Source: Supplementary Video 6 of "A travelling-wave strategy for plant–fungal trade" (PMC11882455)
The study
The authors grow mycorrhizal fungi with carrot root organ cultures in two-compartment Petri plates. The fungus, but not the root, can cross into a second compartment, where an imaging robot maps the hyphal network. Hyphae lack internal cross-walls. At chosen network positions the authors film the hyphal contents at high magnification and measure particle speeds.

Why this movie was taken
It is the high-magnification recording associated with the figure panel that introduces the kymograph analysis of movement inside hyphae. It is label-free bright-field imaging (×100 objective): no dye or fluorescent marker, so any organelle or other object with enough contrast is visible. Single panel, real-time recording; the printed clock runs from 0 to 20 s. Scale bar 10 µm. The strain is not stated for this movie; it is probably Rhizophagus irregularis A5, as in the related flow videos. The frames do not mark which way the root or the hyphal tips lie.

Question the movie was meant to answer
How, if at all, do the contents of the hyphae move over the recording, in terms of direction, speed and changes with time?

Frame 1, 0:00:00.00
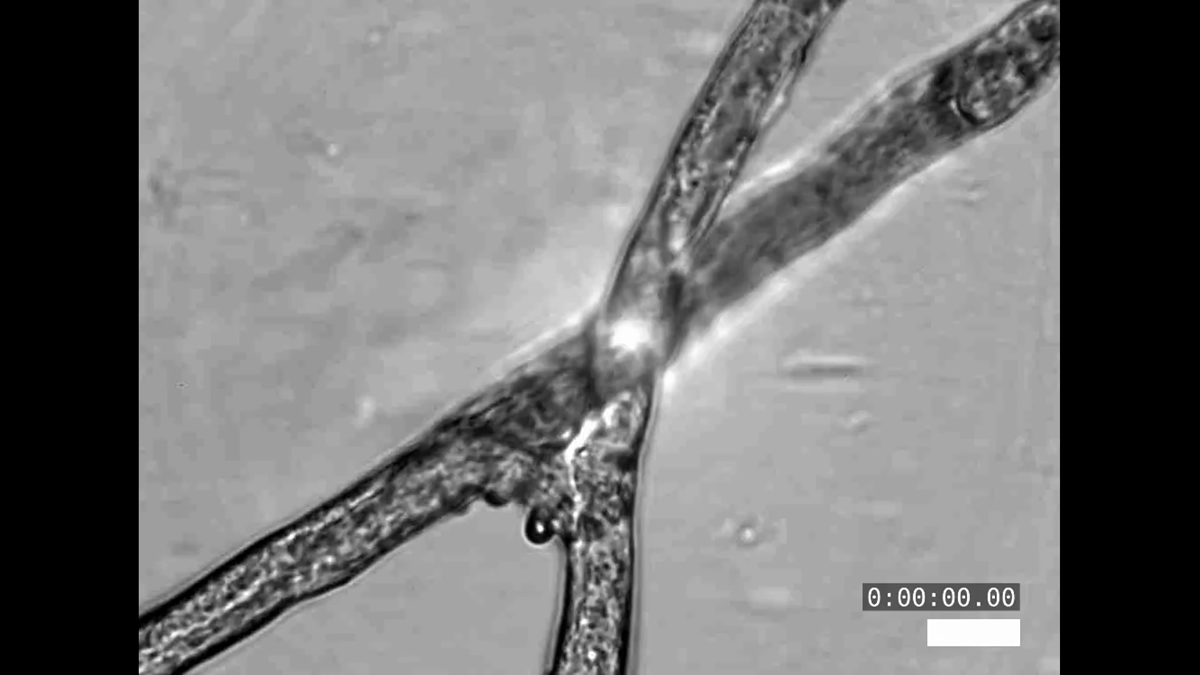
These are hyphae of an arbuscular mycorrhizal fungus, roughly 6-9 µm wide, meeting where four arms converge. Without cross-walls, each hypha is a continuous tube in which many nuclei share one cytoplasm with mitochondria, vacuoles and lipid droplets. In such fungi, carbon received from the root, largely as lipid, must travel outward to growing tips, while phosphorus, held partly as polyphosphate in vacuoles, must return to the root. Other work describes cytoplasm streaming both ways within a single hypha, probably through a combination of pressure-driven bulk flow and motor transport along the cytoskeleton. This recording tests how the contents move here: which way, how fast, and how steadily over 20 s.

At time zero the arms are packed with fine granules right up to the walls, as expected of living, cytoplasm-filled hyphae rather than emptied ones. Bright-field contrast cannot identify the granules; refractile ones may be lipid droplets, and a rounded compartment in the upper right arm could be a vacuole. The arms lie at different depths, so whether all share cytoplasm through a branch or fusion, or some merely cross, remains open. A single frame shows no direction or speed, and granule rows along the lower left arm only hint at lengthwise tracks.

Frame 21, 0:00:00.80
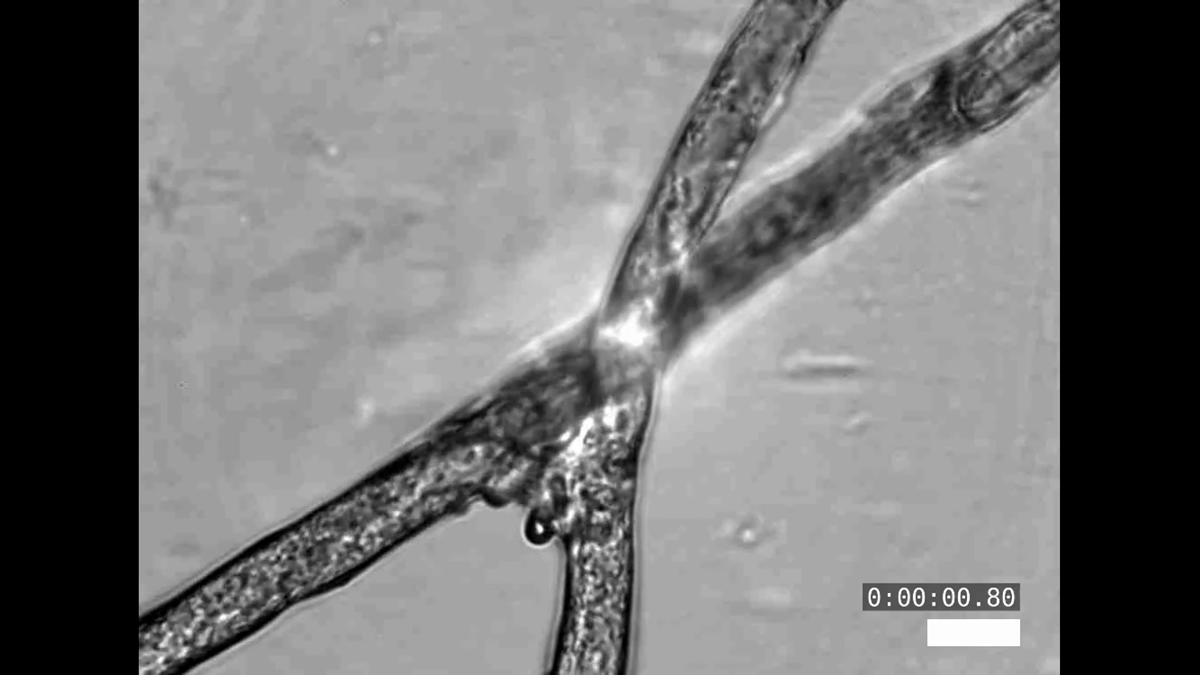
Cytoplasm is streaming fast through the whole crossing in a common sense: it arrives along the lower left and lower arms and leaves along the two upper ones. Granules run toward the junction at about 15-19 µm/s in the lower left arm and 10-11 µm/s in the lower arm, while contents move outward at about 25 µm/s in the upper right arm and roughly 4-12 µm/s in the upper arm. Walls and the dark droplet-like body at the crotch stay put, so the contents move and the hyphae do not.

Motion in the lower left arm carries on through the broad region above the crotch toward the upper right arm, and the lower arm's stream continues into the upper arm. This suggests two continuous hyphae crossing, possibly touching or joined at the crotch. Most visible bodies advance together, well above the few µm/s usual for motor-carried organelles in other fungi, so pressure-driven bulk flow is the likelier main drive. A few dark bodies in the upper arm nevertheless creep toward the junction at about 1.5-2 µm/s, against the stream; these may be motor-carried or lie in a separate lane.

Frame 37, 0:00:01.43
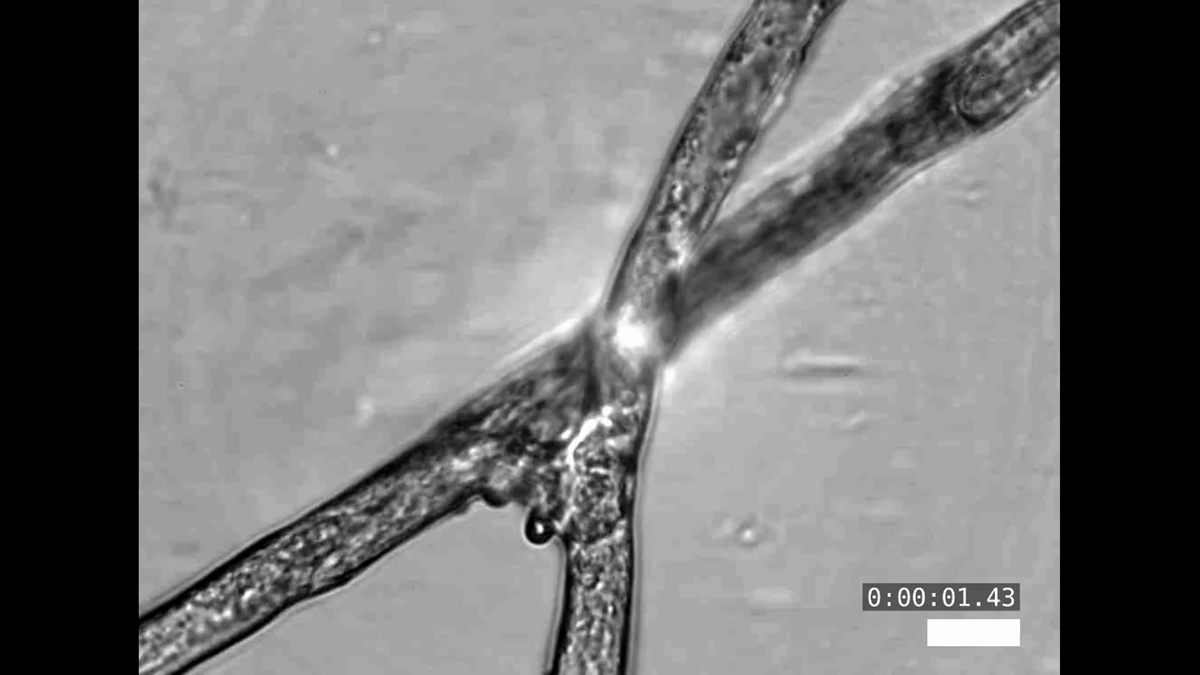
The common stream is speeding up, and it peaks around 1.4 s. The upper right arm now carries its contents away from the junction at about 34 µm/s, the lower left arm feeds the junction at about 19 µm/s, and the lower arm does so at about 11 µm/s. Clusters of rounded bodies and smoother, streaked cytoplasm follow each other along the upper right arm, so organelles travel in uneven batches.

Neighbouring bodies advance together and the two hyphal routes rise in step, as expected if one changing pressure difference pushes on both. The upper right arm is much faster than the lower left arm that seems to feed it. A narrower open path, an extra inflow or a different focal depth could each explain that, and this movie does not decide between them.

The bright curved line beside the lower arm holds its place while granules race past it, so it is probably wall or a contact edge. The upper right arm's curved boundary also stays fixed while cargo passes its level, so it does not visibly block transport.

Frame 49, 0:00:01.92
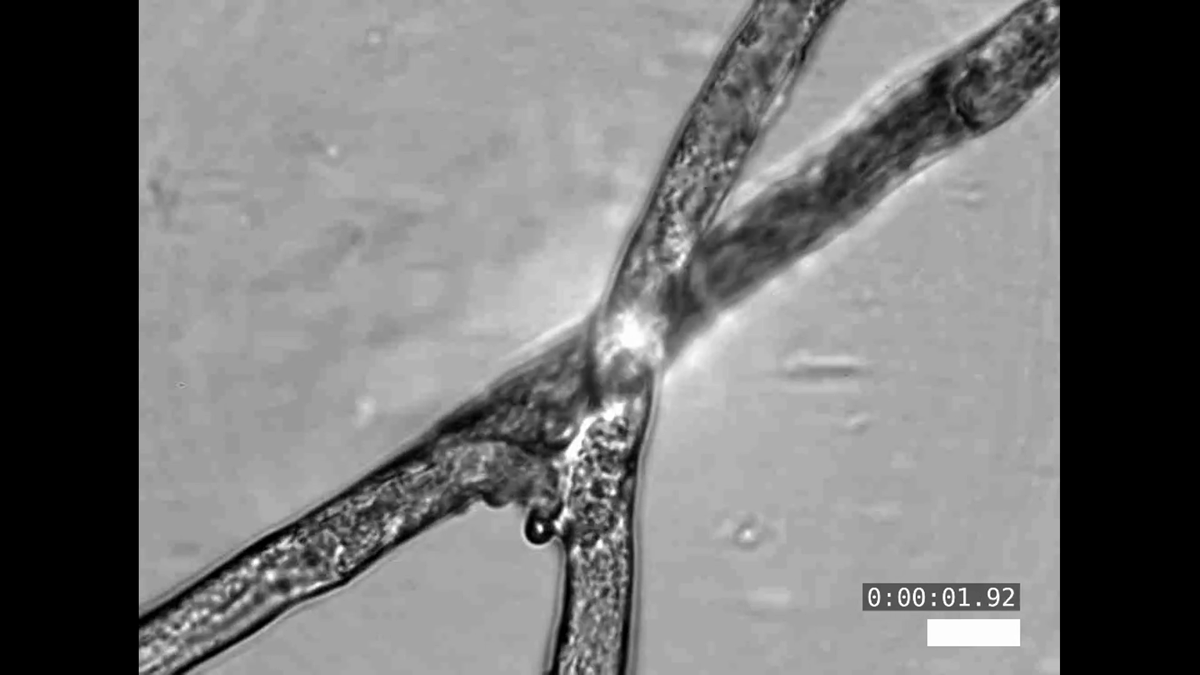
The stream keeps its direction in every arm but has passed its peak and is slowing. The upper right arm falls from about 34 to 25 µm/s outward, the lower left arm from about 19 to 13 µm/s toward the junction, and the lower arm from 11 to 8 µm/s. All three slow within the same half second, which points to a weakening shared drive rather than to individual organelles letting go of their motors.

As the fast stream eases, a second population shows in the lower left arm: bodies drifting away from the junction at about 1-1.5 µm/s while the rest still runs toward it. The arm therefore carries two opposing streams at once, a fast one and a slow one. Motors along the cytoskeleton could drive the slow stream, though a return flow at another depth would look similar.

Organelle-rich and smoother cytoplasm still alternate at the upper right arm's base. The arched line between the lower left arm's main lumen and the broad region above it sharpens, and may be a fold or the edge between two streams.

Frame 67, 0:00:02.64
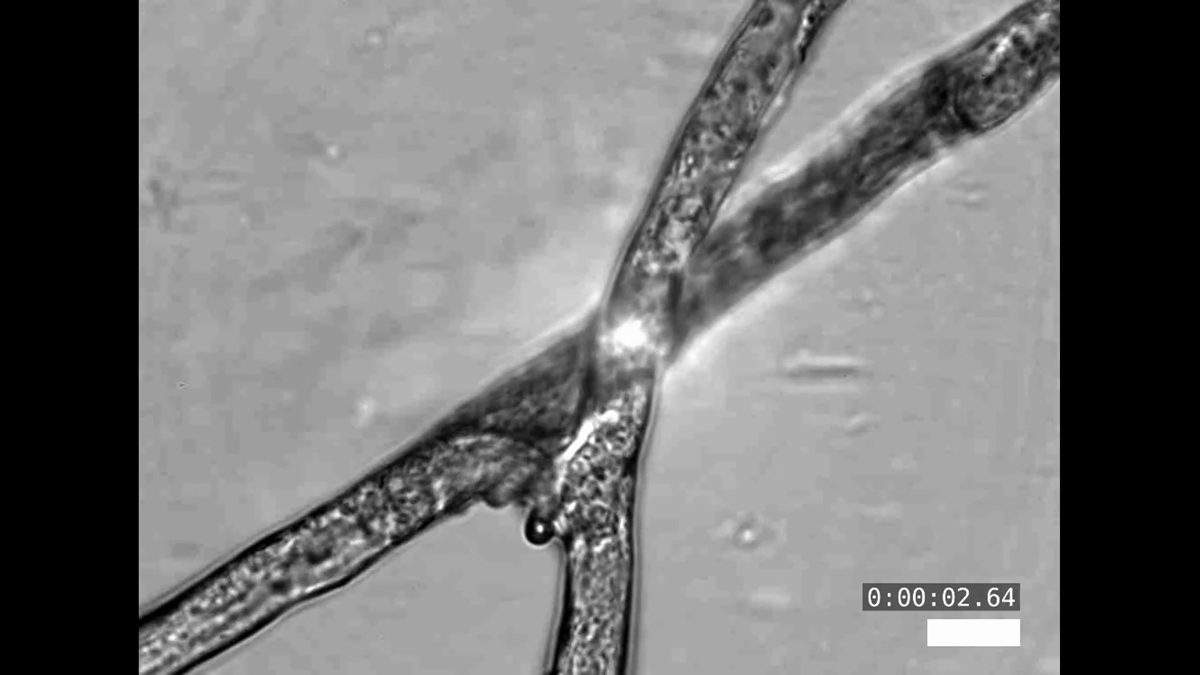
The flow is braking hard in both hyphae without yet turning. The upper right arm drops from about 25 to 10 µm/s outward, the lower left arm from 13 to 5 µm/s toward the junction, and the lower arm from 8 to 4 µm/s, while the upper arm's outward stream slows to about 3 µm/s or less. The decline is smooth: granule batches stay together and simply advance less each moment, so the driving pressure difference is probably fading steadily.

Slower travel is also why vesicle-like bodies in the lower arm beside the junction, and the rounded cluster at the upper arm's base, can now be recognised from one moment to the next. They are still moving, toward the junction in the lower arm and away from it in the upper arm.

In the lower left arm, the slow outward stream of about 1.5 µm/s persists in the middle and outer part of the tube, so opposing movement within one hypha continues as the bulk flow weakens. The arched line has not moved, favouring a fold or a boundary between streams over a drifting vacuole.

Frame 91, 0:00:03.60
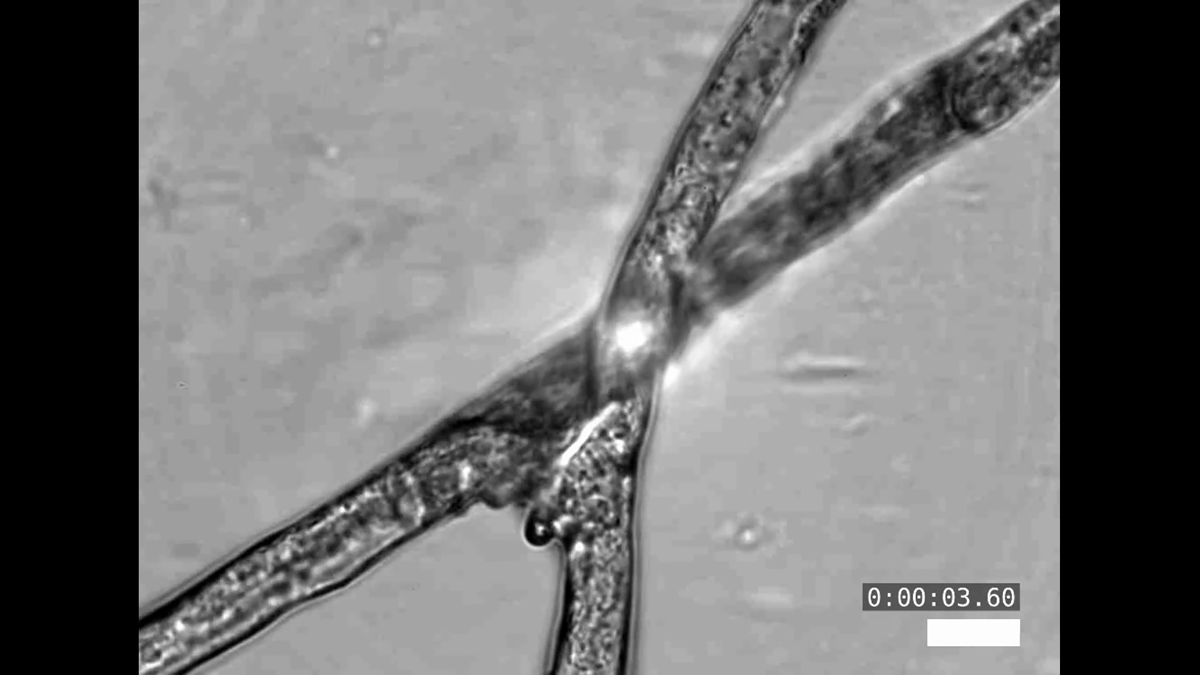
The bulk flow is dying away, and the hypha made of the lower and upper arms turns first. Granules in the lower arm slow to rest at about 3.4 s and begin to move back away from the junction; those in the upper arm halt between about 3.4 and 3.8 s. The other hypha has not turned yet: the lower left arm still feeds the junction at about 3 µm/s and the upper right arm still carries its organelles outward, down from 10 to about 3.5 µm/s.

The arms therefore pair by timing as well as by path, lower with upper and lower left with upper right. That favours two separately driven hyphae crossing here, with at most limited exchange where they meet. Bodies that look anchored in the upper arm are mostly organelles caught at the turning point rather than tethered ones.

A cross-banded group and a short bright line in the lower left arm ride slowly toward the junction with the surrounding cytoplasm, while a slow outward stream of about 1.5 µm/s continues beside them.

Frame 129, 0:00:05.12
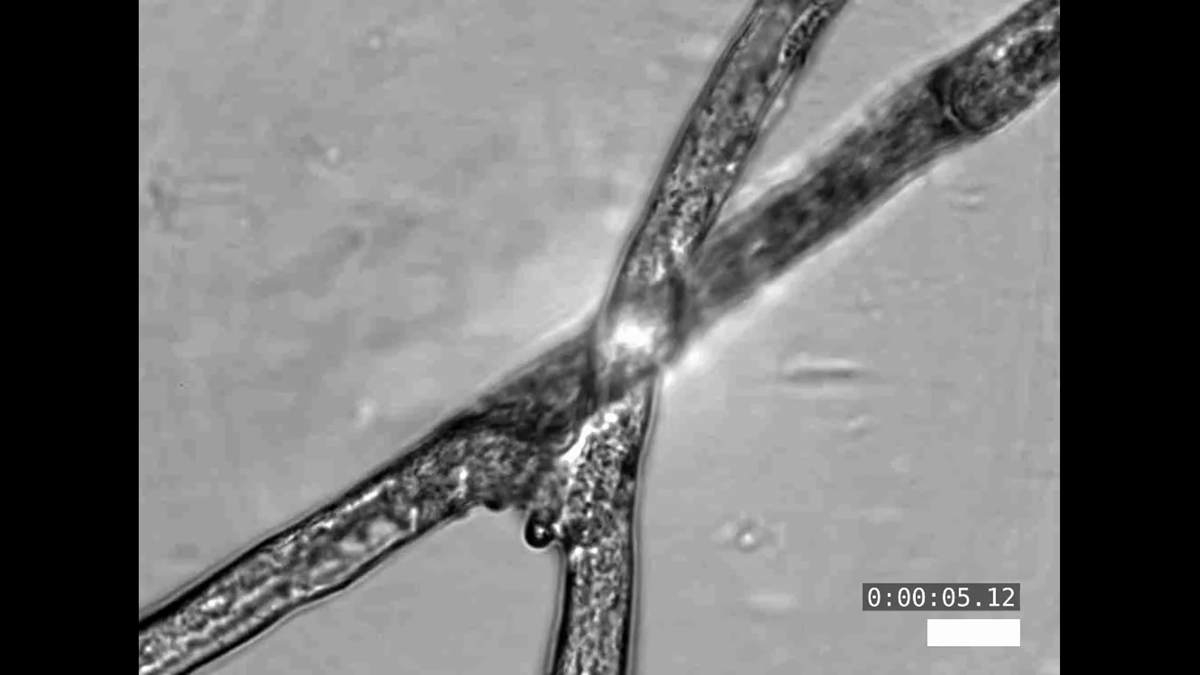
The flow has reversed in the whole crossing. The lower left-upper right hypha comes to rest at about 4.2-4.4 s, roughly 0.8 s after the lower-upper hypha, and then runs backward. By 5.12 s the upper right arm carries cytoplasm toward the junction at about 7 µm/s, the lower left arm carries it outward at about 3 µm/s, and the lower arm outward at about 6 µm/s, fed by inward movement of a few µm/s in the upper arm.

The same organelles slow, stop and retrace their path, and neighbours turn together. A reversed pressure difference along the hypha explains that best; motors would have to switch direction in concert. What reversed it lies outside the field, perhaps a change in uptake, growth or flow elsewhere in the network. The cross-banding and bright line in the lower left arm look almost still because the flow there is near its turning point.

The slow streams do not turn with the bulk: in the outer half of the lower left arm, bodies keep moving toward the junction at 2-3 µm/s while others beside them move outward.

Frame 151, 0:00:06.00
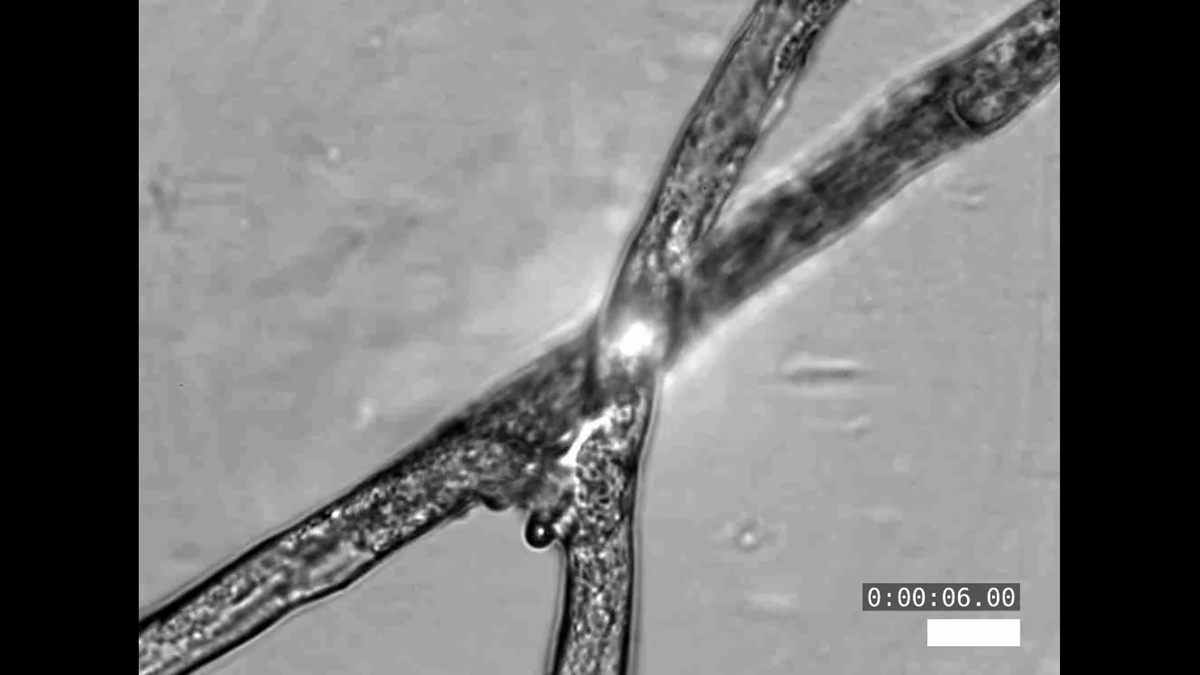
The reversed flow is gathering speed. The upper right arm now sends cytoplasm toward the junction at about 15 µm/s, twice the speed at the start of this interval, and the lower left arm carries it outward at up to 8 µm/s. The lower arm runs outward at 8-9 µm/s, supplied by the upper arm, where the faster contents move toward the junction at several µm/s. Entry and exit have thus swapped, with the same arms still paired.

The cross-banding and short bright line leave with the stream, so they were cargo. Behind them, dense granular cytoplasm fills the lower left arm near the junction and forms a front against a smoother, elongated pale body farther out, perhaps a vacuole.

Speed is not uniform across each tube. In the lower left arm the side facing the crotch moves fastest, while bodies in the middle and outer part drift at only about 2 µm/s, some outward and some toward the junction. Slow and fast lanes side by side suggest bulk flow passing organelles held back by motors, the cytoskeleton or the wall.

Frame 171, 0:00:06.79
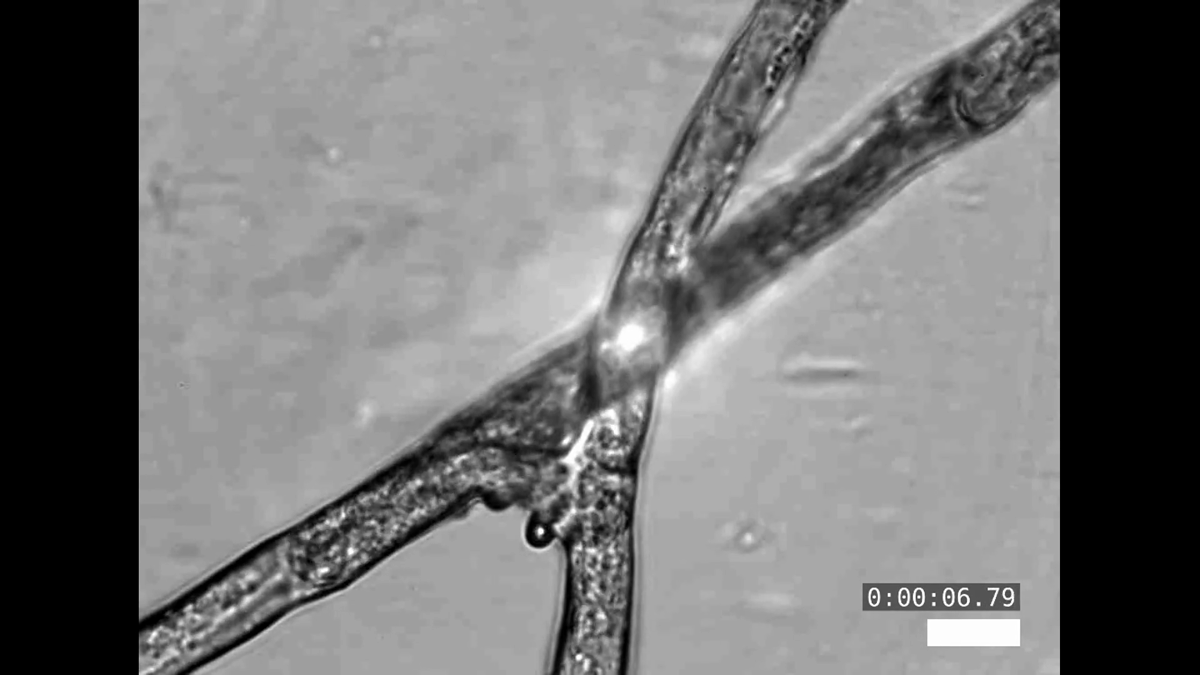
The reversed stream strengthens further and its source is clear: cytoplasm comes in along the upper right arm at about 16-19 µm/s and leaves along the lower left arm at 8-10 µm/s. The granule-packed front in the lower left arm advances by about 8-9 µm without a pause. Smooth streaks ahead of it drift outward at only about 2 µm/s, so the front is catching up with slower material rather than pushing everything at one speed.

The lower-upper hypha runs the same way, with granules leaving along the lower arm at about 9 µm/s. In the upper arm, a new fast batch enters from outside the field and heads for the junction at up to about 10 µm/s, passing a dark granule group that creeps outward at about 1 µm/s. That group moved independently of the bulk flow, as expected of organelles held on the cytoskeleton or near the wall.

The arched line sharpens again. Flow below it is clearly outward while material above it is slower, so it may mark the edge between two streams, with a fold still possible.

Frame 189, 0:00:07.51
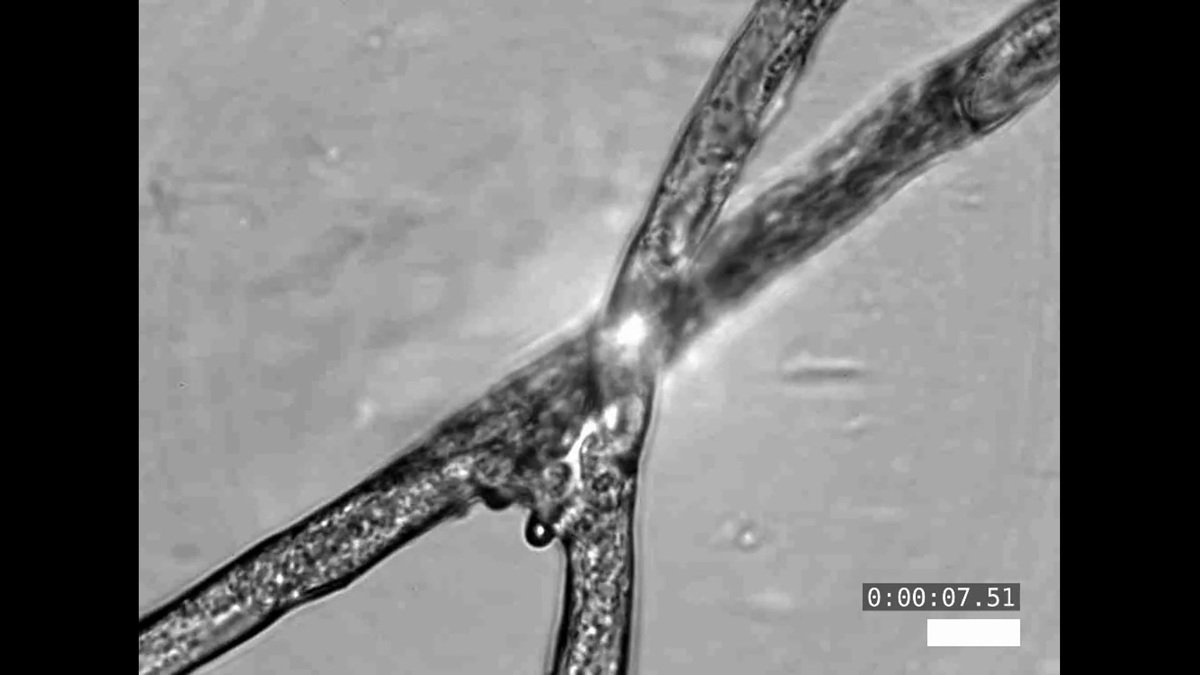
The reversed flow reaches its maximum. The upper right arm carries cytoplasm toward the junction at about 23 µm/s, the lower left arm outward at 9-10 µm/s and the lower arm outward at 9-10 µm/s. The peak is weaker than the first surge in the opposite sense, when the upper right arm reached about 34 µm/s.

The lower left arm's granule front keeps pushing outward at about 9-10 µm/s, then loses its edge as granules spread over the slower, smoother material ahead. The fastest granules travel on the side facing the crotch and those in the outer half lag, so the batch is sheared and mixes as it travels.

The upper right arm also carries a minority stream the other way: along its side nearest the upper arm, bodies move outward at about 2 µm/s while the rest rushes inward. Fast batches continue to enter through the upper arm. The arched line fades as coarse, vesicle-like bodies fill its place, which weakens the idea of a fixed fold and suits a shifting boundary between streams.

